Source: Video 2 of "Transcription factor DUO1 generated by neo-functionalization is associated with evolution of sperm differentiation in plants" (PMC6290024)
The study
The authors examine transcription factors expressed during male gamete formation in the liverwort Marchantia polymorpha and other plants and algae. One is MpMID, an RWP-RK factor whose relative acts in sperm differentiation in the green alga Volvox; they made a knockout, Mpmid-1ko.

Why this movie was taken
It is one of a pair, wild type and Mpmid-1ko, showing sperm discharged into water from male reproductive branches. The genotype here is unsure: the supplement titles this movie Mpmid-1ko, but its description says wild type (Movie 1 has the opposite mismatch). Single panel, no fluorescent marker; the methods describe filming discharged sperm, unfixed, by dark-field microscopy, so material that scatters light looks bright on black. The description gives 4 frames per second for 30 s; Movie 1 is given as 20 per second for 6 s. Because the descriptions may be swapped and both give about 120 frames, timing is also unsure. No clock is printed. The scale bar reads 100 pixels (in Japanese); its physical length is not given.

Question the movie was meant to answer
Do the discharged sperm move in water, and if so, how?

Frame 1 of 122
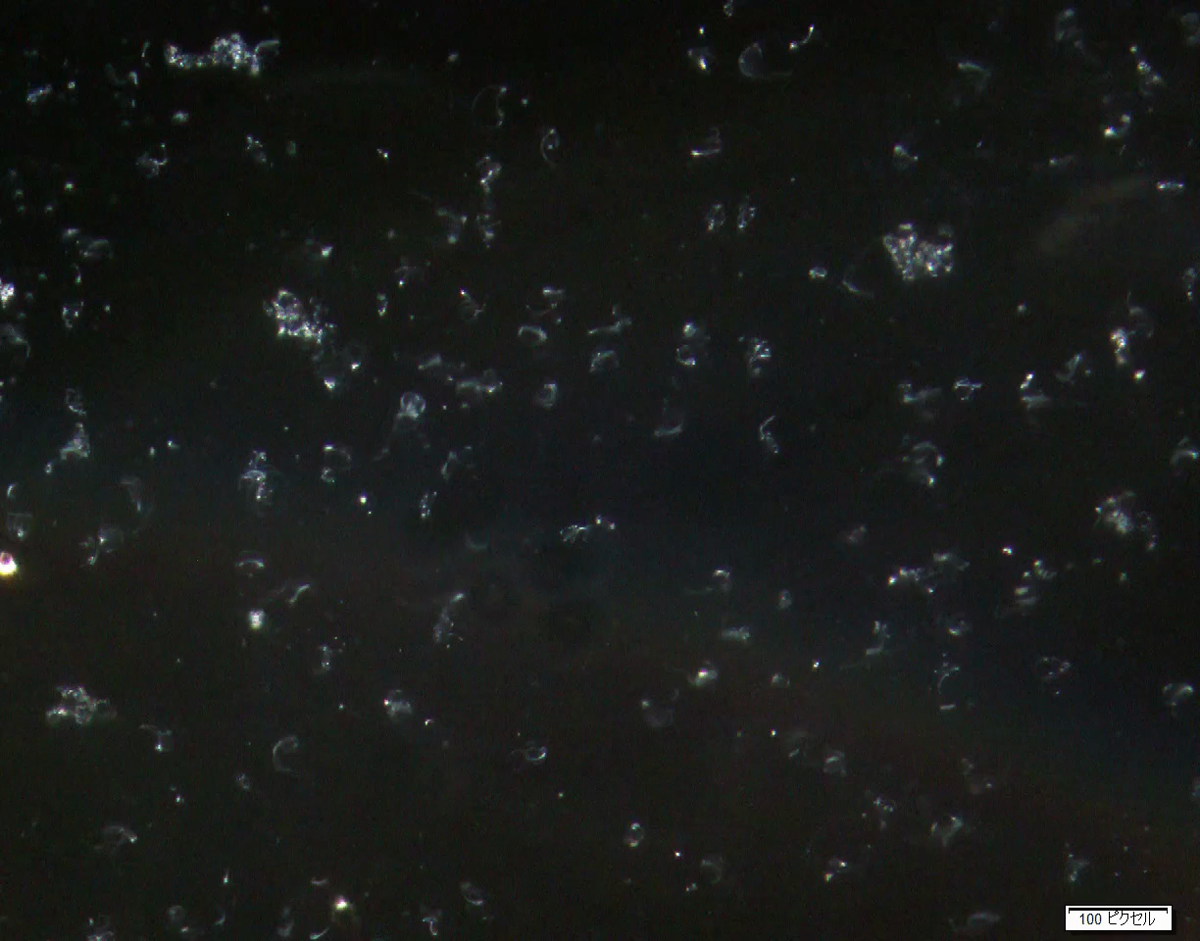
The male branch of *Marchantia polymorpha* has released its sperm into water, and they now lie scattered as separate cells with a few clumps among them. In liverworts, each spermatid loses most of its cytoplasm and remodels into a slender, coiled cell: a condensed, elongated nucleus lies along a ribbon of microtubules, and two flagella arise near the front. Dynein motors bend those flagella, and their beating normally carries the sperm through a water film to the egg in the archegonium.

The experiment asks whether that machinery works when MpMID, an RWP-RK transcription factor, is present or missing. The genotype here is uncertain, so the cells must be judged on their behaviour alone.

Many small bodies are curved, hooked or ring-like, as expected of coiled sperm, and some trail faint threads that are probably flagella. This suggests that at least some cells reached a late stage of differentiation. The compact granular aggregates are probably sperm still stuck together, perhaps with leftover antheridial material, and the bright dots could be shed cytoplasm or debris. Some arcs are hazy, which could mean beating during the exposure or simply cells out of focus. One frame cannot show swimming; the test is whether individual cells change shape and travel independently of their neighbours and the clumps.

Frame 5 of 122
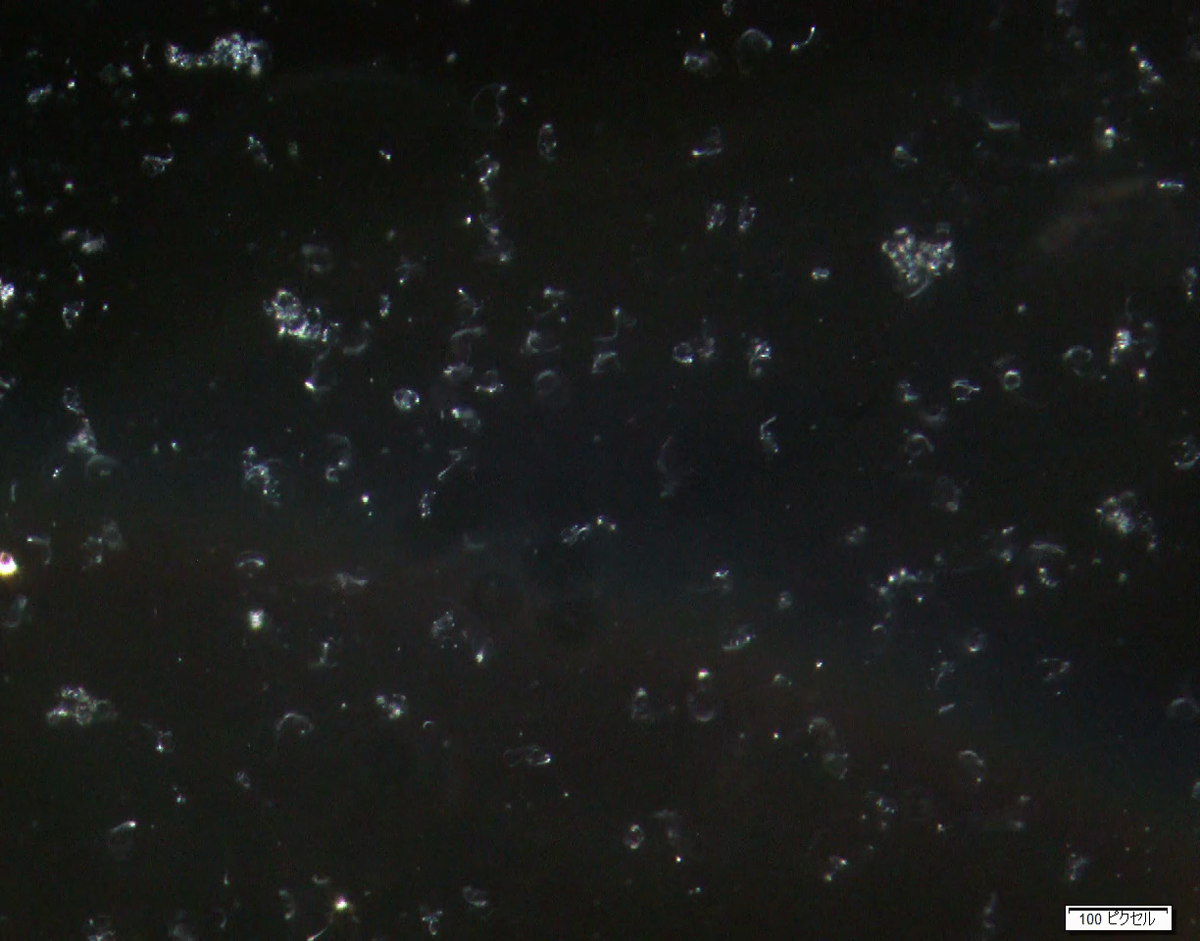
Some of the sperm are actively motile, which passes the test set at the first frame. Individual cells turn, change their outline and shift by up to about a body length or two, while their close neighbours, the compact clumps and the bright specks hold their places. Bulk flow would carry them all together, and Brownian jostling should not reorient cells this size so strongly, so dynein-driven flagellar beating is the likely cause. A curved cell below the central group swings into a long, faint arc, and another pulls slightly away from a granular body that stays put. The hazy arcs that change from frame to frame are therefore probably moving cells or flagella, at least in part.

Progress is limited: many sperm stay in place, and some seem to flex or pivot about a fixed spot, perhaps stuck to the glass or to debris. The interval is about 1 s or 0.2 s, depending on the frame rate, so speed cannot be judged, and motility alone does not settle the genotype.

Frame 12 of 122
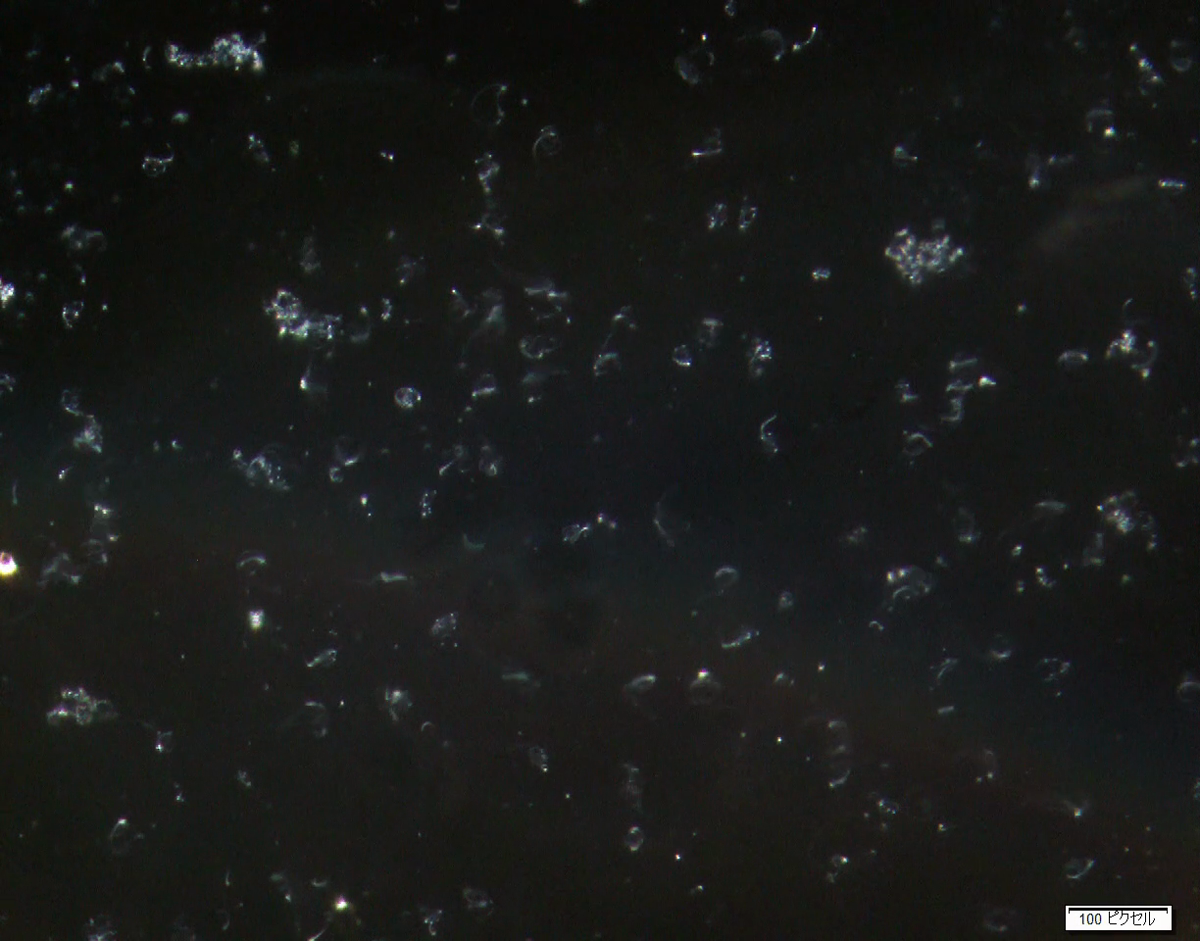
A subset of the sperm is making sustained forward progress, so flagellar beating is producing swimming as well as flexing in place. Several cells in and below the central group advance in small, same-direction steps, covering roughly one to two body lengths, and at least two travel along different headings. Neighbouring coils and bright specks barely move, which argues against bulk flow.

The travelling cells alternate between compact curls and open arcs. The cell that had swung into a faint arc closes up, moves on and opens again, probably because a fairly stiff coil is rolling as it advances and showing different faces; real flexing could add to this.

Other sperm only pivot. Near the upper right, one swings clockwise around a bright granule that stays put, always keeping close to it, as if tethered there. The large upper-right clump seems to change outline, mostly because a free sperm slides along its underside to the far edge; the clump itself turns only slightly, perhaps tugged by beating sperm trapped inside. Seven frames span about 1.75 s or 0.35 s, so absolute speed remains open.

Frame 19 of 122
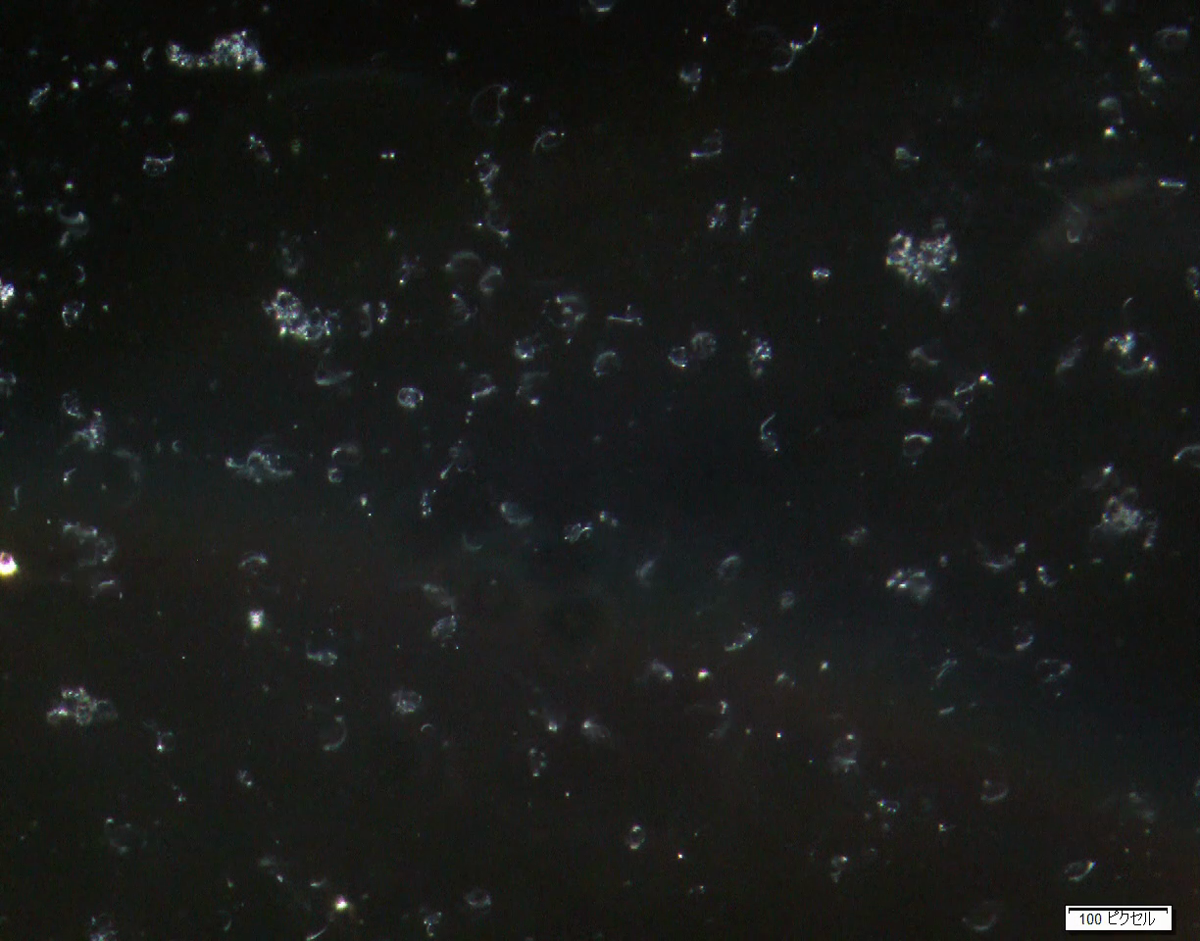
Free-swimming sperm keep travelling, each on its own heading, so the flagella of this subset are giving sustained thrust. One below the central group moves on by roughly two body lengths in small steps, alternating between hazy crescent and compact bright curl, which supports the idea of a coiled cell rolling as it advances. The sperm that had opened into a faint arc first turns almost on the spot, then shifts away and moves on, so progress is uneven. Another glides toward a stationary granular body and slows as it reaches it, perhaps through contact or adhesion.

The sperm pivoting at the upper-right granule is still beside it and continues clockwise over its top, so that attachment probably holds. In mouse, sperm tethered to a surface likewise spin around their attachment site (PMC4354980). Lower in the field, another sperm curves away clockwise from a second granule; it had already circled back to this granule once, so its closed path only brushes past. The sperm that had slid along the upper-right clump comes off its edge.

A ring-shaped sperm and many clumped cells hardly move; immotility, sticking and immaturity all remain possible. Motility is therefore mixed, which does not identify the genotype.

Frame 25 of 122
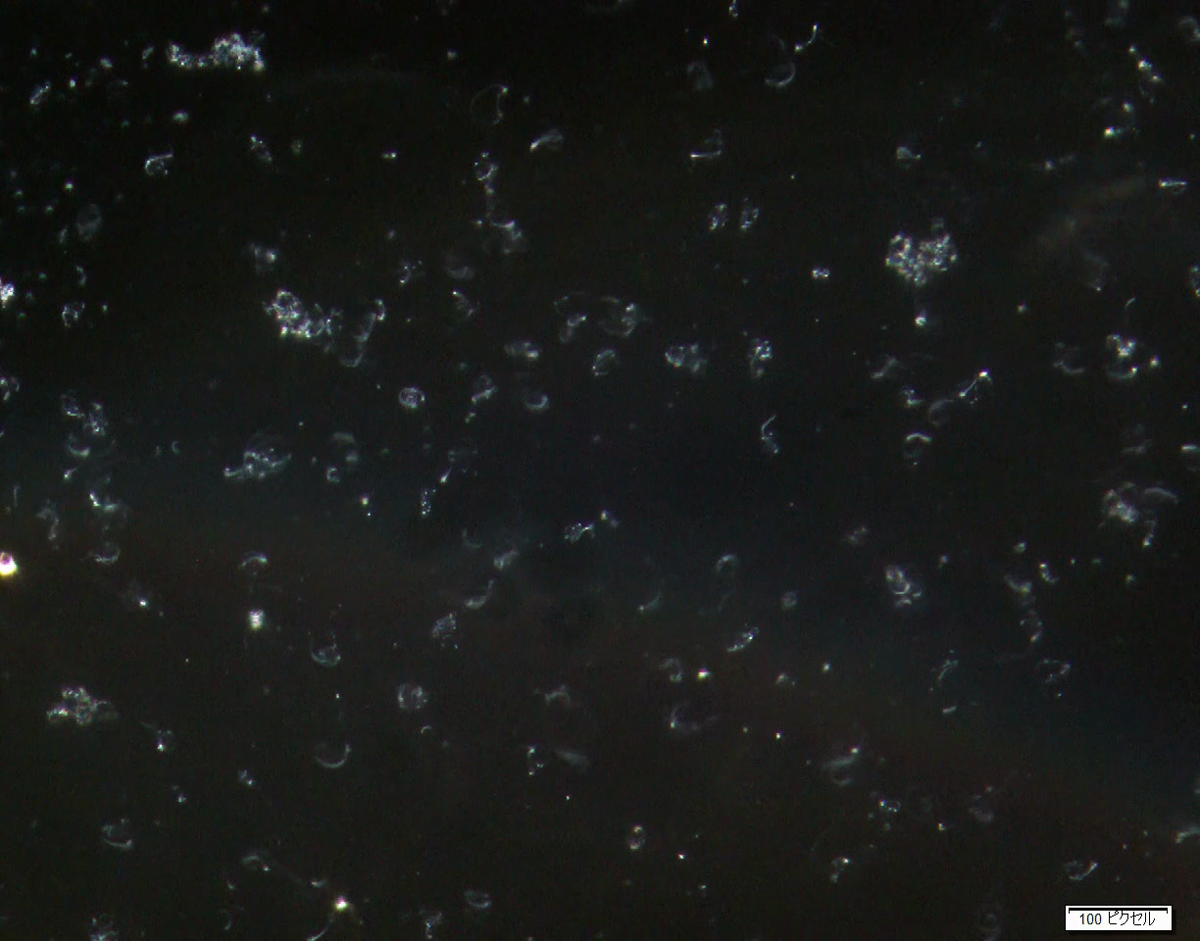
Swimming sperm now meet and pass other cells, and their flagella keep them moving through most of these encounters. A crescent-shaped sperm beneath the left-central clump rotates as it climbs about one body length, ending against two cells beside the clump. Another swims up to a short chain of sperm. Contacts like these could enlarge clumps if the surfaces stick, but chance meetings explain them as well as attraction does.

Contact is not always lasting: a sperm beside a stationary granular body moves off sideways by over a body length. If it is the one seen slowing there earlier, firm adhesion is unlikely.

Steady swimmers cover roughly one to one and a half coil diameters in six frame intervals, so about one diameter per second at 4 frames per second, or five at 20. The ring-shaped sperm still holds its place, while a small cluster nearby changes outline without travelling, probably because cells held in it are still beating.

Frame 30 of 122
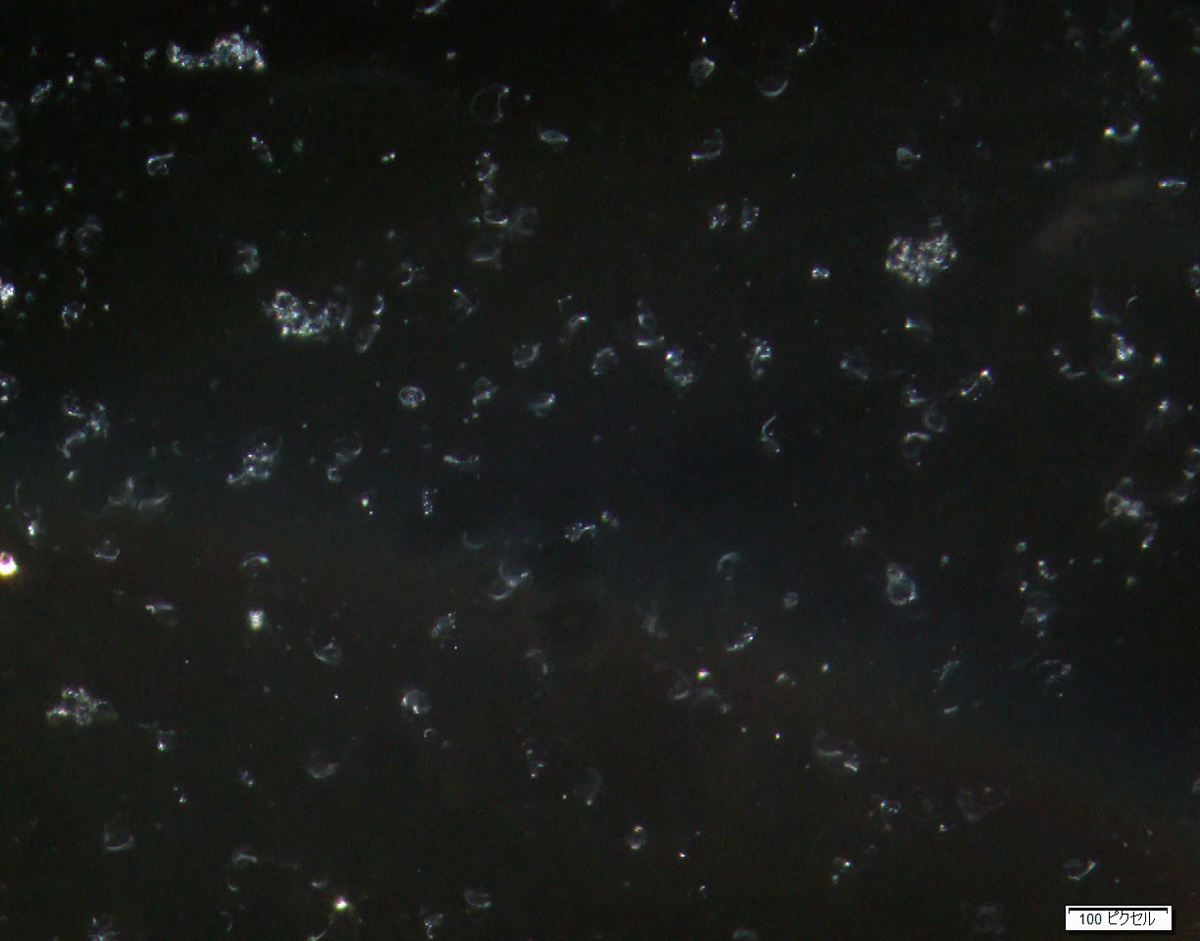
The free-swimming sperm behave as independent swimmers with no shared heading, as expected in plain water with no archegonia releasing attractant. Near the left edge, two neighbouring sperm move apart, one by about a body length and the other by roughly half of one. A third, above the left-central clump, drifts sideways while alternating between ring and bright patch, again consistent with a rolling coil. Opposed motion this close together is hard to explain by flow.

Encounters continue to be brief or undecided. The sperm that had climbed to the two cells beside the left-central clump appears to sweep past them and end at the clump's edge, leaving the pair in place, so that contact did not hold it. Whether it sticks to the clump is not yet clear. Below the central group, two crescents come together and overlap, perhaps only crossing at different depths.

The ring-shaped sperm still does not travel. Pace is similar to before, and motility remains mixed.

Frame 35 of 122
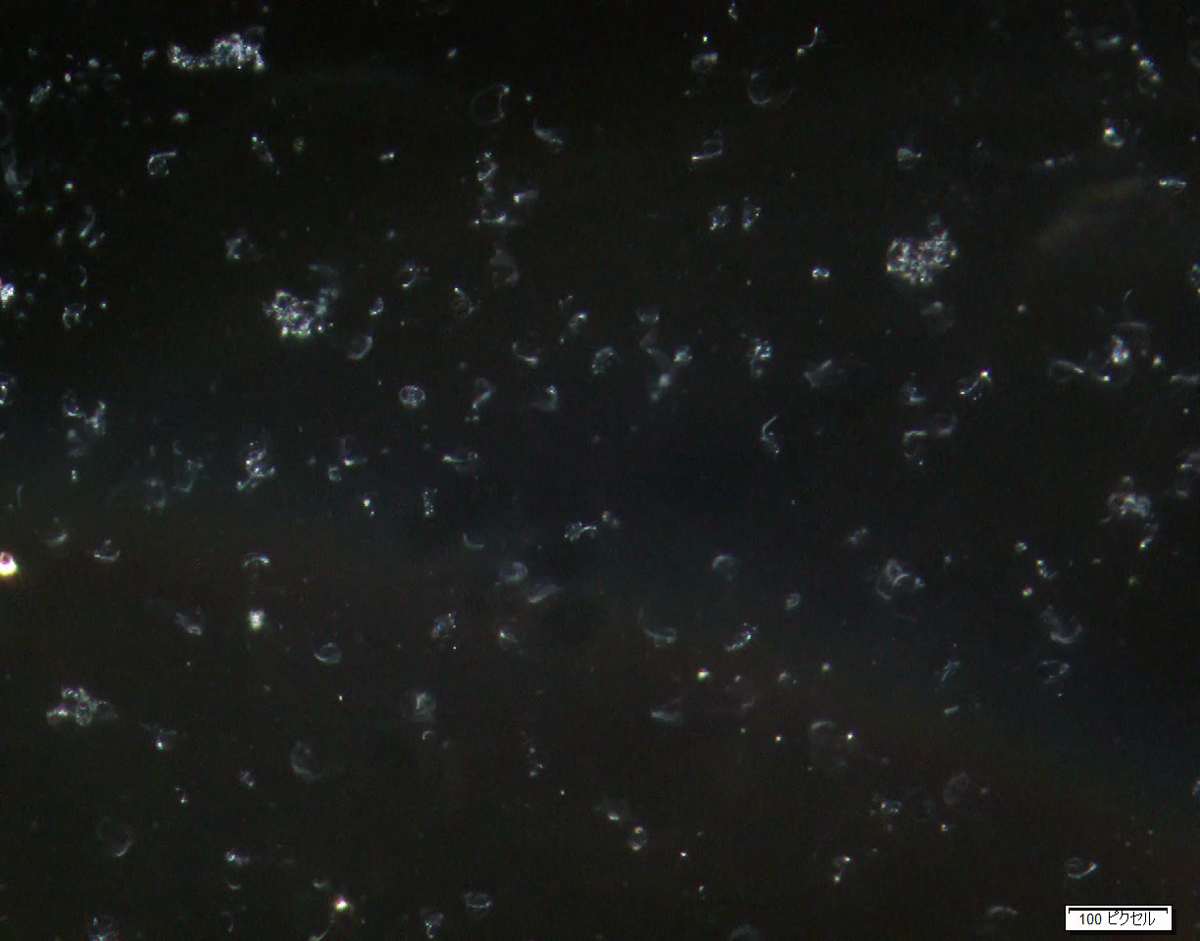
The sperm separate again after meeting, so contact in plain water does not usually bind them. The two crescents that overlapped below the central group stay superimposed for a couple of frames, then part into two distinct cells, which fits swimmers crossing, perhaps at different depths. The sperm at the edge of the left-central clump slides on up its flank and ends as a hazy cell just above it, leaving that side of the clump bare, so it has not stuck where it first touched.

Free swimmers keep up steady thrust. One beneath the crossing pair advances sideways by about a body length in small steps, and two near a fixed bright granule drift apart.

Other cells show activity without progress. A large ring-like body right of centre opens into several arcs while staying put, which could be two entangled sperm or one coil tilting. The ring-shaped sperm and a hook-shaped cell barely change, so they are either stuck or not beating.

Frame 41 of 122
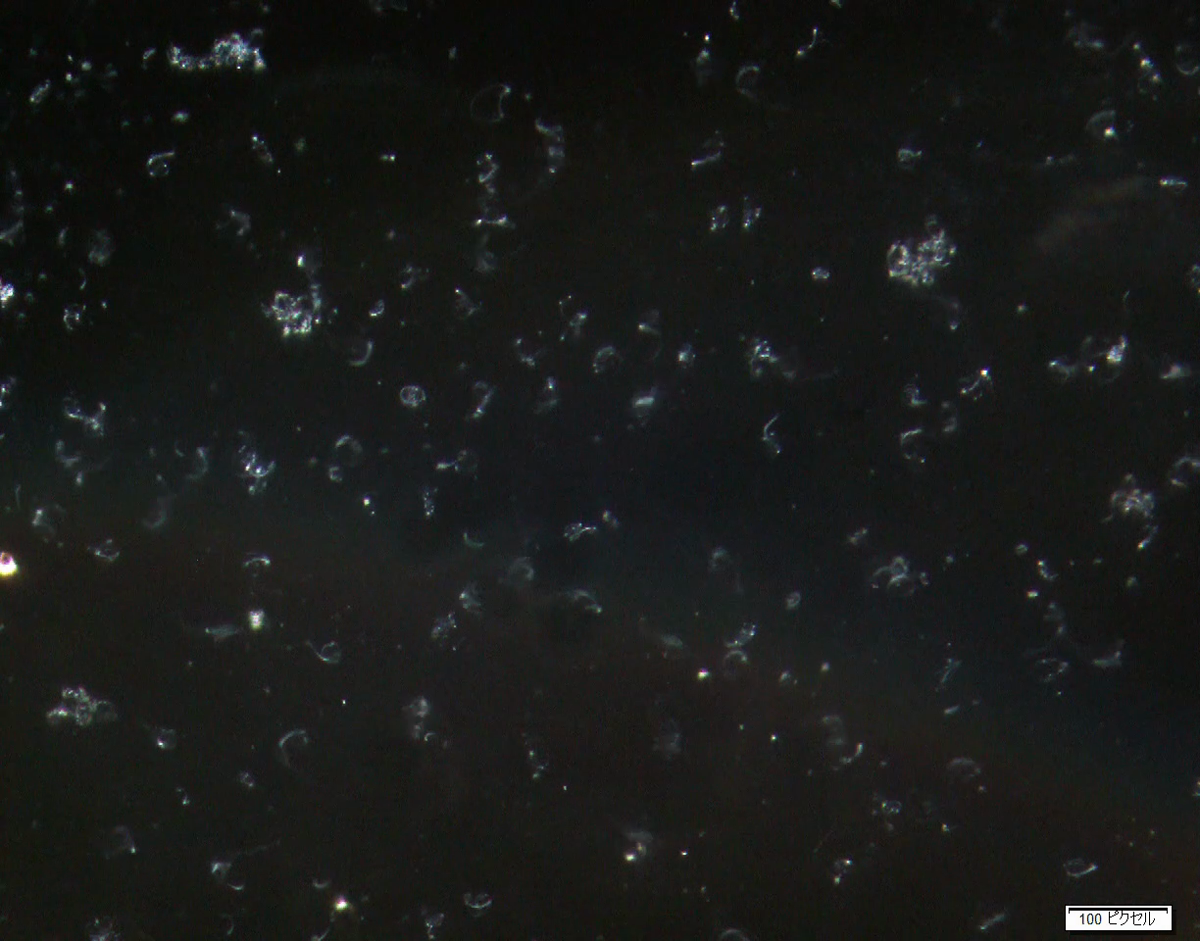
Free-swimming sperm keep up their thrust, and those that crossed earlier go on separating. One of the two crescents below the central group moves sideways by about one and a half body lengths in small steps, while its former partner mostly turns in place. A nearby sperm covers nearly two body lengths diagonally and ends beside a granular cell. Another shifts away from the short chain it had been touching, leaving part of the chain behind, so that contact was loose.

Near the left-central clump, the sperm that climbed its flank swings from arc to compact bright body but stays close, with a faint streak between it and the clump. It may be held for now by a flagellum or by neighbouring cells, or simply be turning there.

Some active sperm get nowhere because they circle. To the right of the lower-left clump, a well-separated crescent swings clockwise around a centre about one coil diameter away and comes back to roughly where it was at the start, touching nothing visible. Another cell opens into a broad arc beside a small stationary one without travelling, probably by tilting or turning on the spot. The ring- and hook-shaped sperm still hold position, so immotility or firm adhesion remains possible.

